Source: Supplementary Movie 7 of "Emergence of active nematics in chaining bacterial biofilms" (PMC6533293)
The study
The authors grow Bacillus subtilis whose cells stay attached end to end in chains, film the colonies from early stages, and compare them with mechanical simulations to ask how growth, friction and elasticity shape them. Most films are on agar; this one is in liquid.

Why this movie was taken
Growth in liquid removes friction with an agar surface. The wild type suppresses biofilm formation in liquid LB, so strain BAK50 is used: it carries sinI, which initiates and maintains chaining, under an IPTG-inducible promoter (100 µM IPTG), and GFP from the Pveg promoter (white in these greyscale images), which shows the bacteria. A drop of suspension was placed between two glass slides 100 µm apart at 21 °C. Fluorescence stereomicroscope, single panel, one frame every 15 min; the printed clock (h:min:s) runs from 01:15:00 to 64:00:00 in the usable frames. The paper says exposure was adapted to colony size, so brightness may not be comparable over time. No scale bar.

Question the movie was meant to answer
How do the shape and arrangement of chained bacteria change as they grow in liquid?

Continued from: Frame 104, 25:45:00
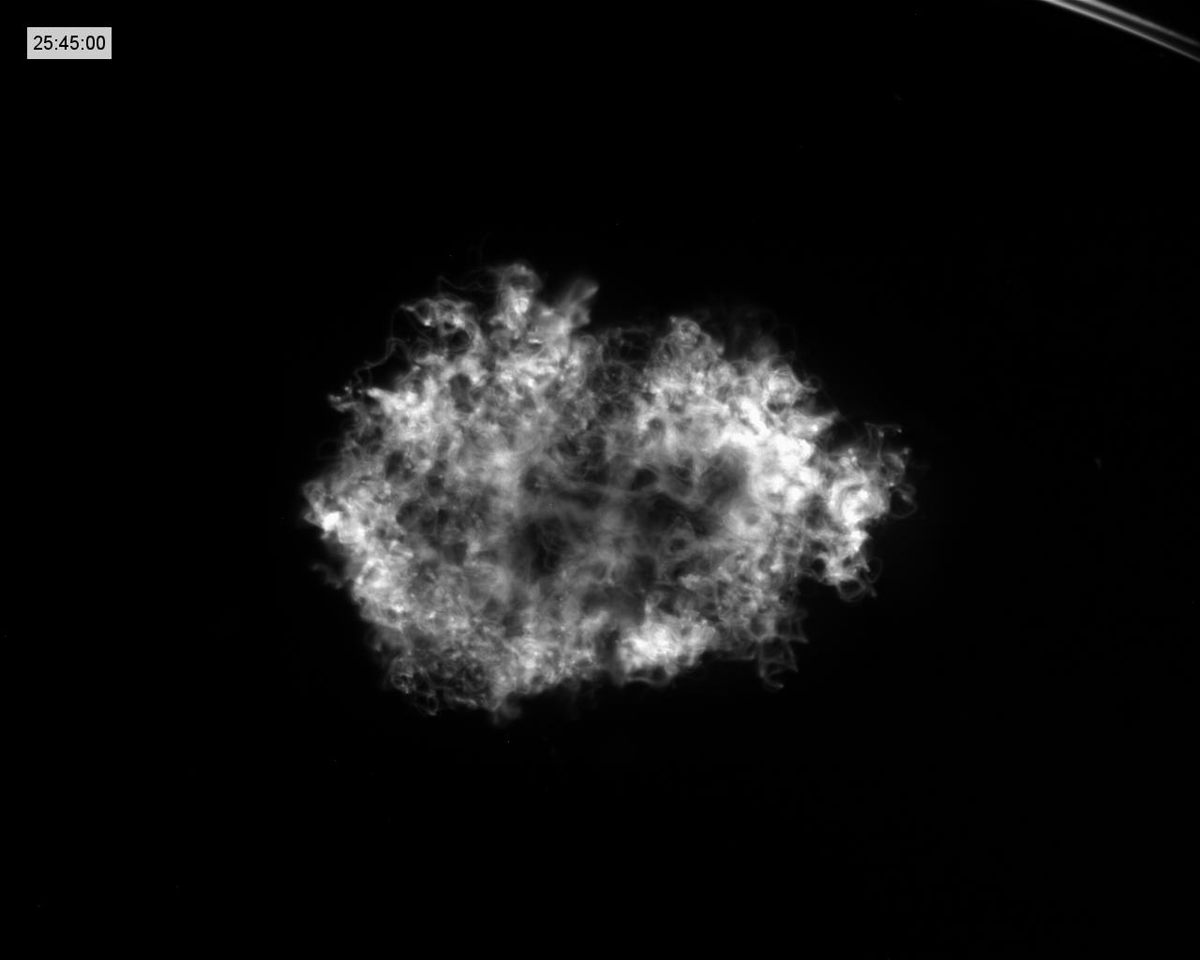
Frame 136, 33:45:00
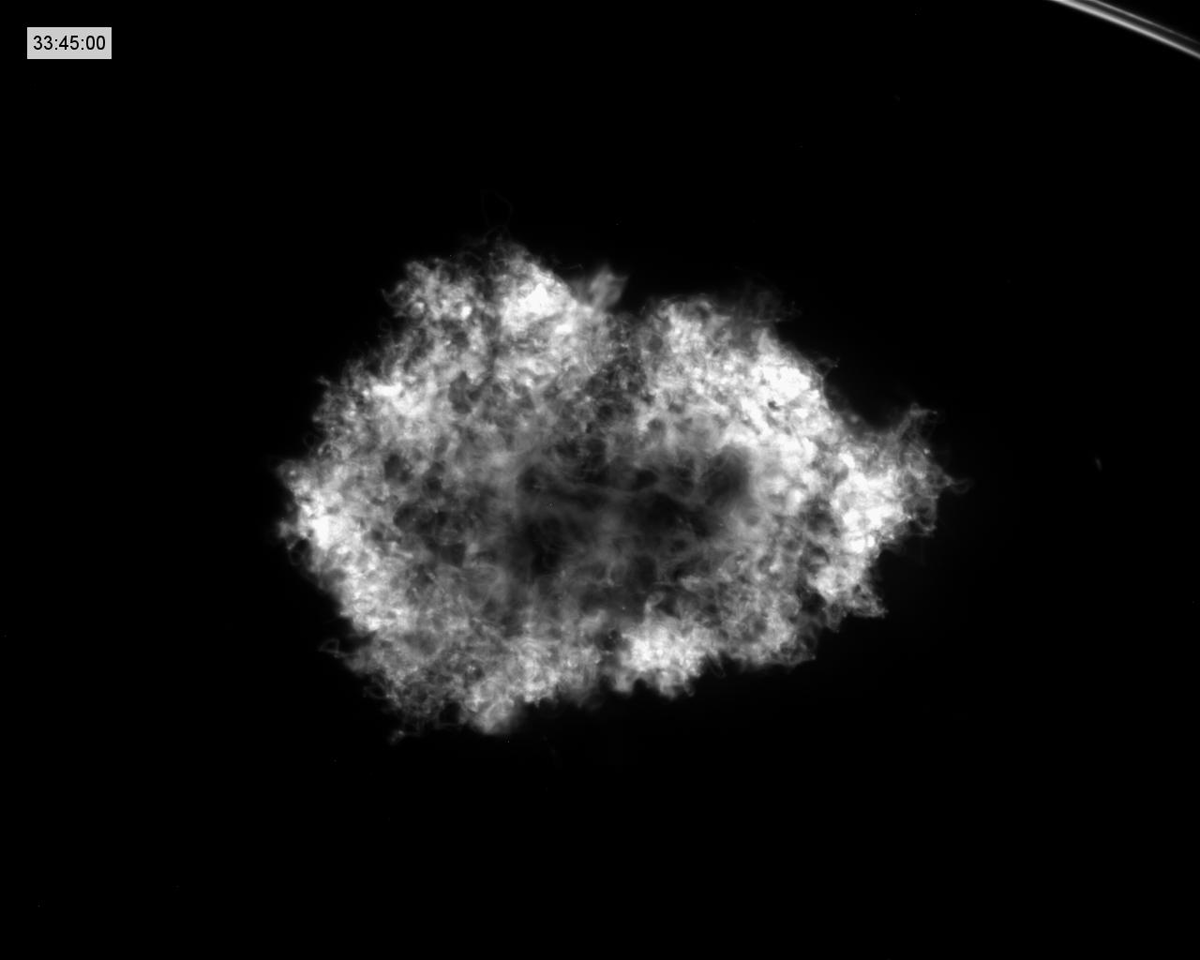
The outer chains keep adding material, but more of it now thickens the rim than extends it. The outline gains only about 20% in area over 8 h, roughly half the previous interval's gain, and spreads most at the two ends of the long axis. Open curls and hairpins fill in or are overtaken by about 29 h, and the cleft beside the lobe at one tip narrows progressively until the lobe joins the main mass. A fine-grained mesh replaces the separate loops, probably because lengthening chains buckle into smaller folds once entangled neighbours, and perhaps matrix, restrict them.

The central bundles and pockets still hold their positions, yet their Pveg-GFP falls by about a quarter while the rim brightens severalfold in places. An exposure change cannot move the two in opposite directions, and cell stacking at the rim can explain only the rim's gain. Core cells have therefore probably lost fluorescence: slowed GFP synthesis, bleaching, acidification or cell death would fit. The slides leave the surrounding liquid as the likely route for nutrients and oxygen, which would favour the rim. The slowing spread suggests growth limited to an outer band, nutrient depletion, or tighter packing, which the outline alone cannot separate.

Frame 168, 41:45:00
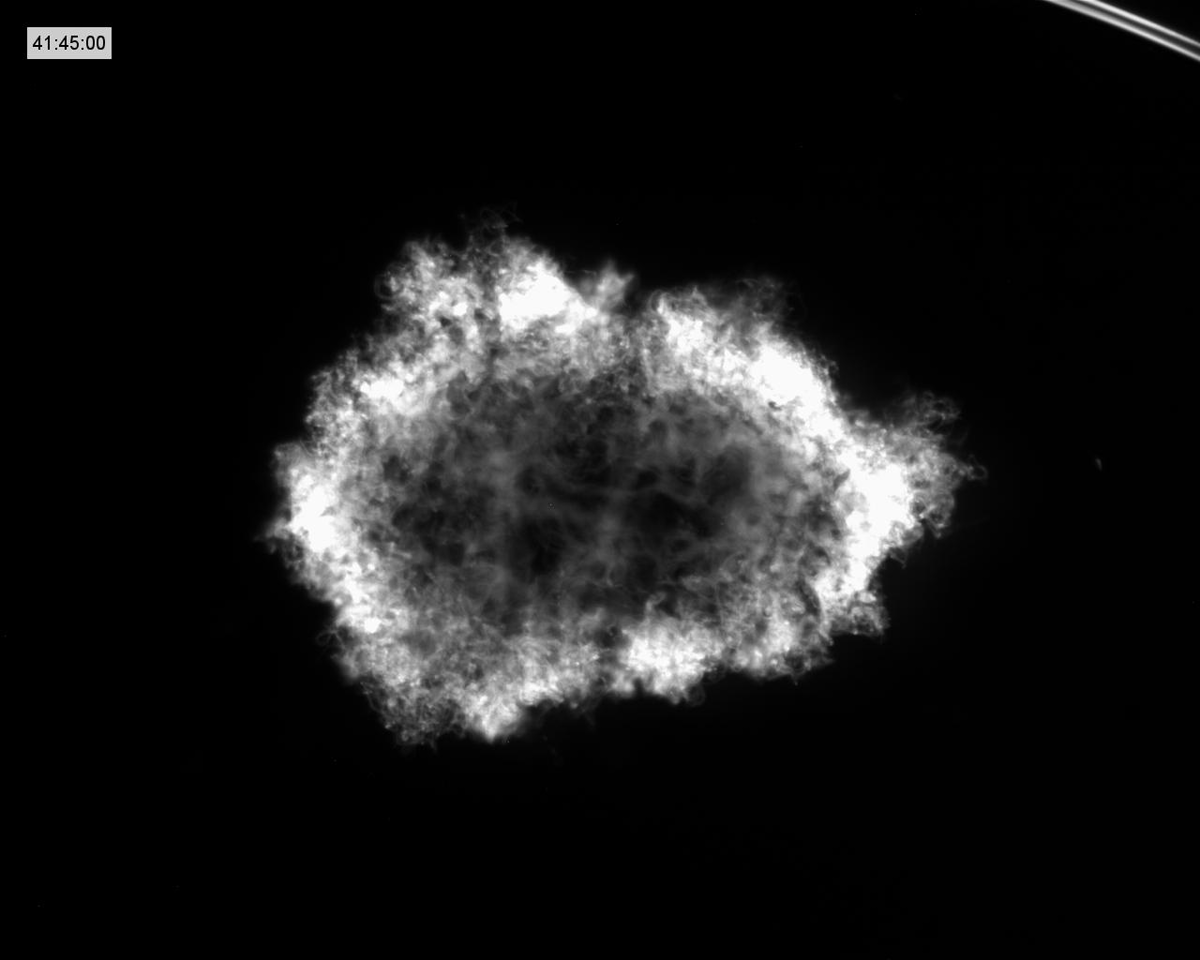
Fluorescence loss is spreading outward through the tangle, leaving a narrowing rim of chains with strong Pveg-GFP. At 33 h 45 min only the centre was markedly dim. The intermediate zone then loses nearly a third of its signal, most clearly after about 36 h, until a broad dim interior meets a bright ring; the deepest core loses about another third. The loss is largest in the interior along the flank facing the drop's edge, which had been the brighter side. Bundles and pockets there keep their positions, so the chains have not moved away; the signal per cell has probably fallen. Stacking may still brighten the rim.

Inner cells have probably slowed GFP synthesis as nutrients or oxygen run short, so degradation, bleaching or acidification is no longer offset. Lysis or sporulation is also possible. Low oxygen would block maturation of new GFP but not erase mature protein. An exposure change could alter absolute brightness, but not this pattern.

The outline gains only about 10%, mostly as fine curls, so even the outer chains now extend it slowly.

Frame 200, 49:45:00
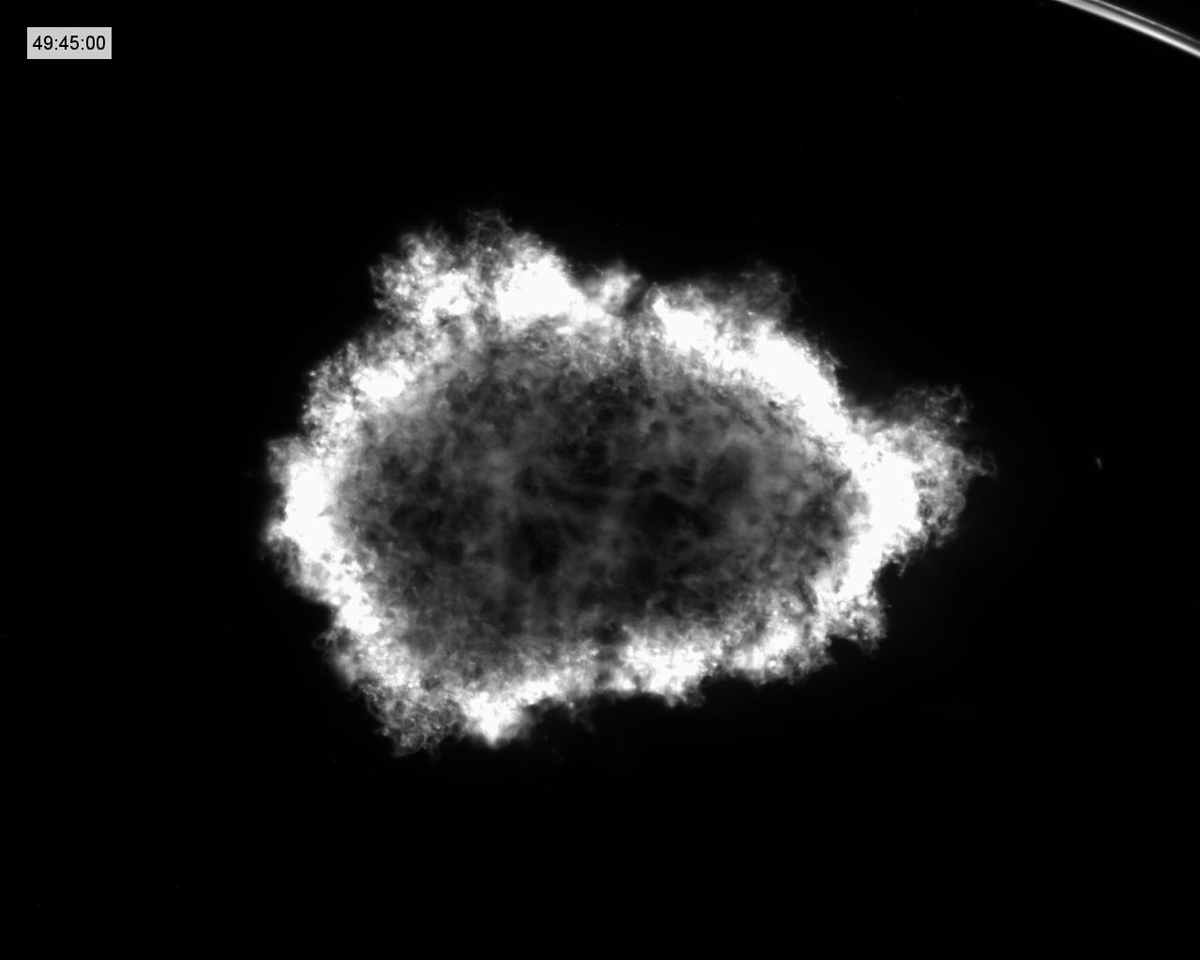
The tangle has nearly stopped spreading and is settling into two zones: an outer band of chains that keeps gaining fluorescence and a dim interior that stays put. The outline grows by only about 6% over 8 h, mainly as fresh curls and small loops along the rim and at the tip of the long axis, so some outer chains still lengthen and buckle. Central bundles and pockets do not move.

Pveg-GFP rises steadily in the rim, while the deepest core stays about as dim as before. A longer exposure alone would have brightened both. Rim cells probably still make GFP, and because GFP is stable, slower elongation would dilute it less, raising the signal per cell; extra stacking between the slides could add to it.

The dimming front still advances outward around nearly the whole inner margin of the rim, where the intermediate zone loses about a fifth to a quarter of its signal and the boundary sharpens. Most of that advance is over by about 46 h, after which the front nearly halts. Perhaps the surviving band now matches the depth that nutrients or oxygen can reach, though neither is measured. Whether the dim cells are dormant, sporulating or dead remains unresolved.

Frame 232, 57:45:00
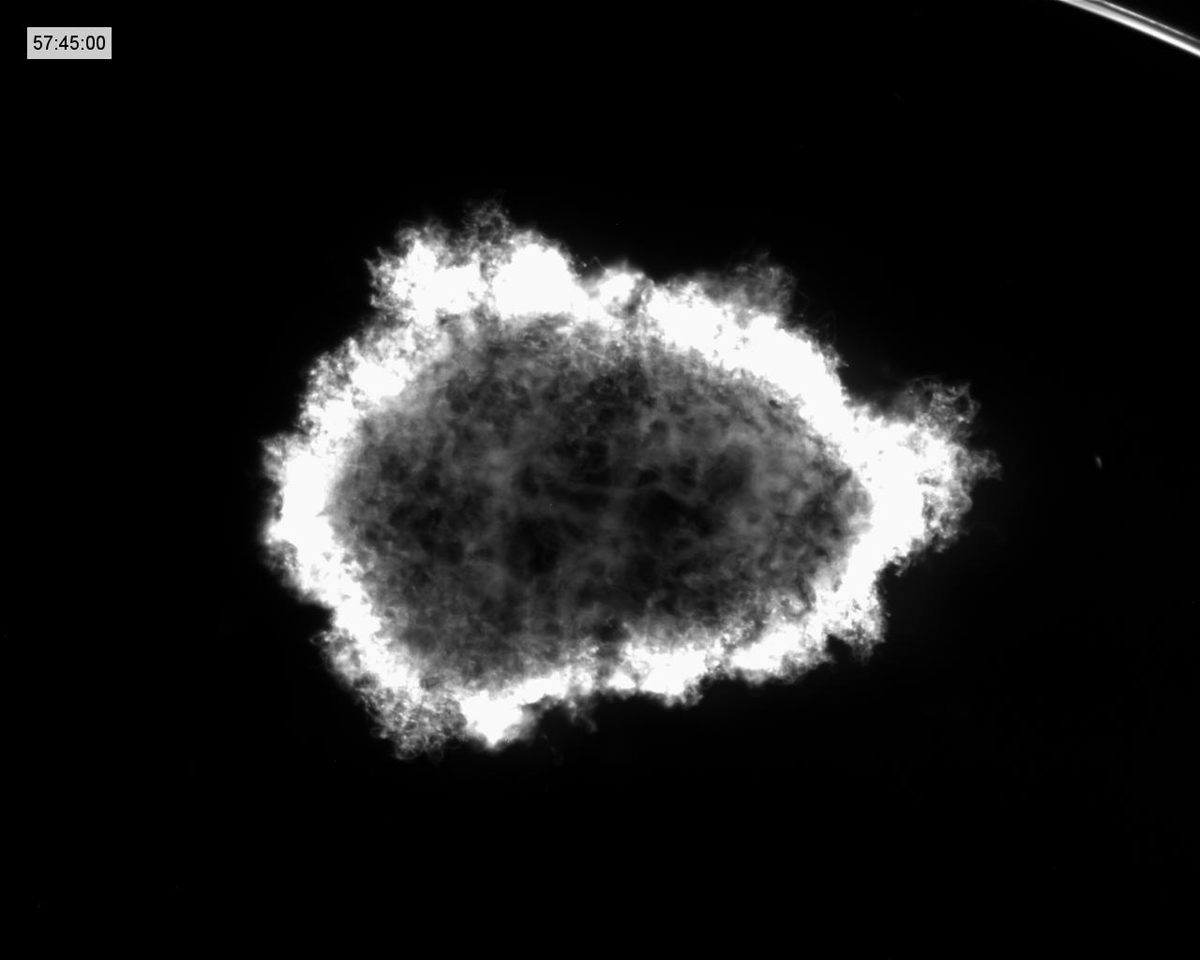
The tangle has almost stopped expanding, but its outer cells are still active: they keep accumulating Pveg-GFP while the outline grows by only about a few per cent. The small gains are mostly wispy curls at the right tip and along the top, so a few outer chains probably still lengthen where neighbours confine them least.

The rim brightens gradually throughout and saturates almost all round, so the wider bright band does not show that it has thickened. New fluorescence requires transcription, translation and oxygen for maturation, so rim cells probably have all three and dilute GFP less as elongation slows. Denser packing could contribute.

The core keeps its bundles, pockets and low signal, and the dimming front has essentially stalled. Its inner cells therefore show no recovery even though the rim has slowed. Either the active rim still intercepts oxygen or nutrients, or those cells are dormant, sporulating or dead; glare from the rim could also mask slight further fading.

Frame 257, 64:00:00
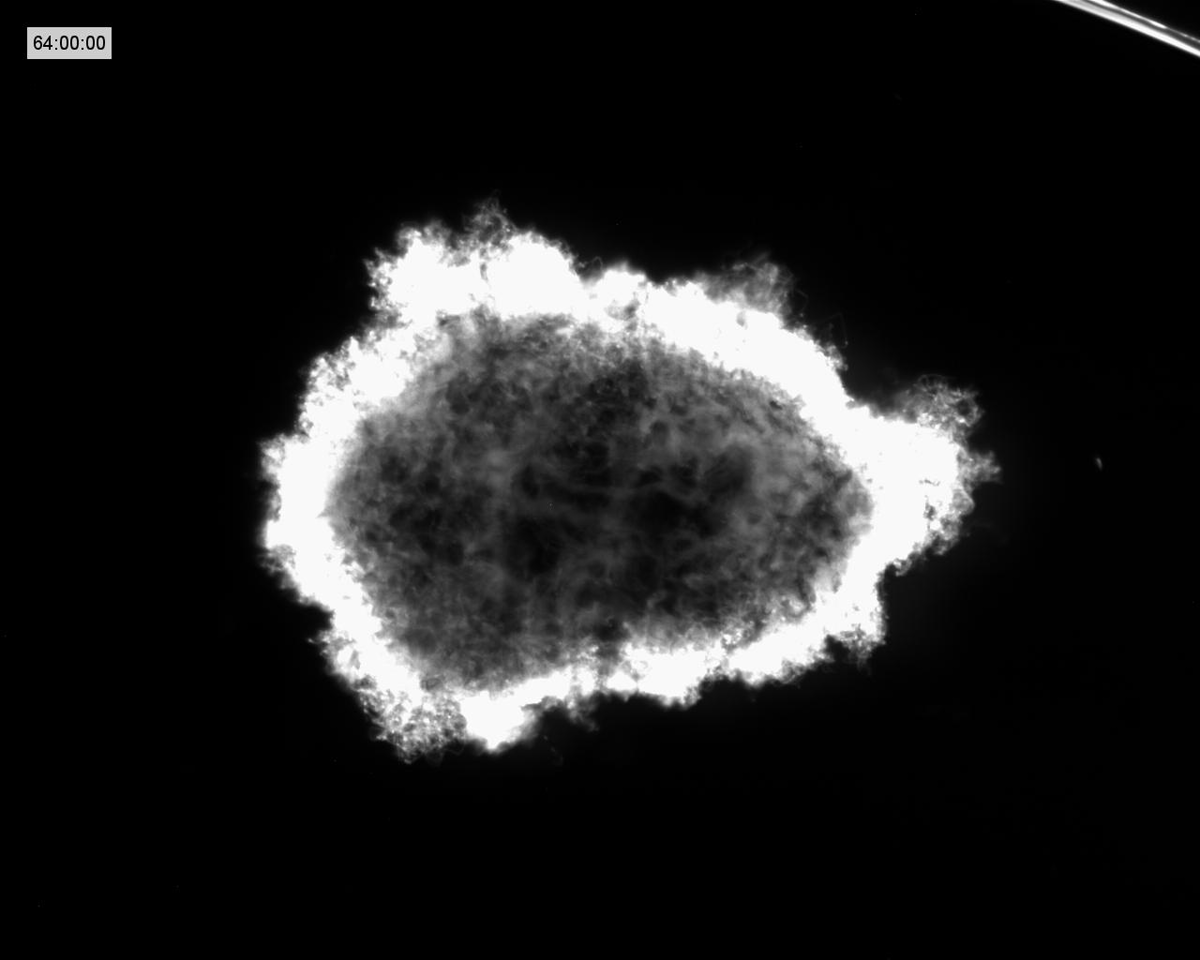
The tangle has essentially stopped expanding and holds its form. Over 6 h its outline gains only about 2% in area, with slight changes in the curls along the rim and at the tip of the long axis. Rim Pveg-GFP still rises: outer tufts that were not yet saturated brighten by roughly a quarter to a half, while the core stays constant, so a longer exposure cannot explain it. Some outer cells probably still make GFP with little elongation to dilute it; chains filling the space between the slides within the same outline could contribute.

The core's bundles and pockets stay in place at about the same low signal, so whatever drained its fluorescence has largely ended. Sharp bundles that still hold some GFP argue against wholesale lysis, which should release this soluble protein; dormancy, sporulation or partial death remain possible.

No chains visibly peel away, so entanglement, perhaps with matrix and continued SinI-driven chaining, keeps the mass together. Overall, the chains went from a folding rope to a compact mesh that grew at its edge and then nearly stopped, probably through nutrient or oxygen limitation.

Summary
Induced SinI keeps dividing *B. subtilis* cells joined, probably through SinR inhibition and reduced autolysin activity, so growth lengthens flexible chains instead of releasing single cells. At 1 h 15 min the chains already formed a multistranded rope with looped ends. By 5 h its signal had tripled (doubling about every 2.2 h) and it had folded into hairpins and paired with itself, wide loops later tightening to small eyes. Repeated folding on thicker ropes made a clump by about 11 h 45 min, which gathered in most free arms by 18 h. Twist, buckling and adhesion probably cooperated, with flow possibly helping. A 1.6-fold magnification change at 18 h 15 min exaggerates apparent growth, but unsaturated signal revealed an open mesh of bundles. From then the central bundles stayed put while outer chains lengthened and crumpled, spreading the outline fastest around 20–23 h and by only about 6% after 50 h. Pveg-GFP fell first in the deep core (from about 24 h), then through the intermediate zone after 36 h; the dimming front nearly halted by about 46 h, while the rim kept brightening to 64 h. This is consistent with nutrient or oxygen limitation inside.

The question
The movie answers this partly. Its clear answer is at colony scale: in liquid, one long rope folds on itself, becomes a compact clump (1 h 15 min to 13 h) and then a rounded, lobed mesh with a curled rim (25 h 45 min to 64 h). Long, extended bundles give way to short, crumpled loops. Companion films sharpen the contrast: a lone chain in liquid lengthens in smooth, gentle bends, whereas a chain on agar buckles locally and packs into flat, parallel swirls. This fits lost friction allowing the whole rope to move and wind, and the authors attribute the liquid form to supercoiling. The agar film uses another setting and the movie has no force or twist measurement, so it cannot separate twist, buckling, adhesion and flow. Single-chain order is not resolved, saturation increasingly hides the interior from about 7 to 18 h, and the third dimension is projected.

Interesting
First, the interior loses Pveg-GFP while its bundles stay in place, and it does not recover. This could mean starvation, hypoxia, dormancy, sporulation or death. I am confident of the pattern, not of the cause. Oxygen sensors, viability dyes, a sporulation reporter and fresh-medium perfusion would test it.

Second, the rope crosses its arms within 15 min and later closes a gap within 15 min, when growth adds less than a tenth to its length if signal follows length. Stored twist or bending may be released, as in macrofibres, though flow could contribute. I am fairly sure that growth alone is insufficient. Tracer beads, fast imaging of handedness, and growth-arrested ropes would separate these.

Third, central bundles and pockets hold their places from 18 h 15 min to 64 h while the rim grows. The core may be jammed, glued by matrix, pinned by the slides, or simply not growing. I am confident of the immobility, unsure why. Matrix mutants, wider gaps and photobleached marks would help.

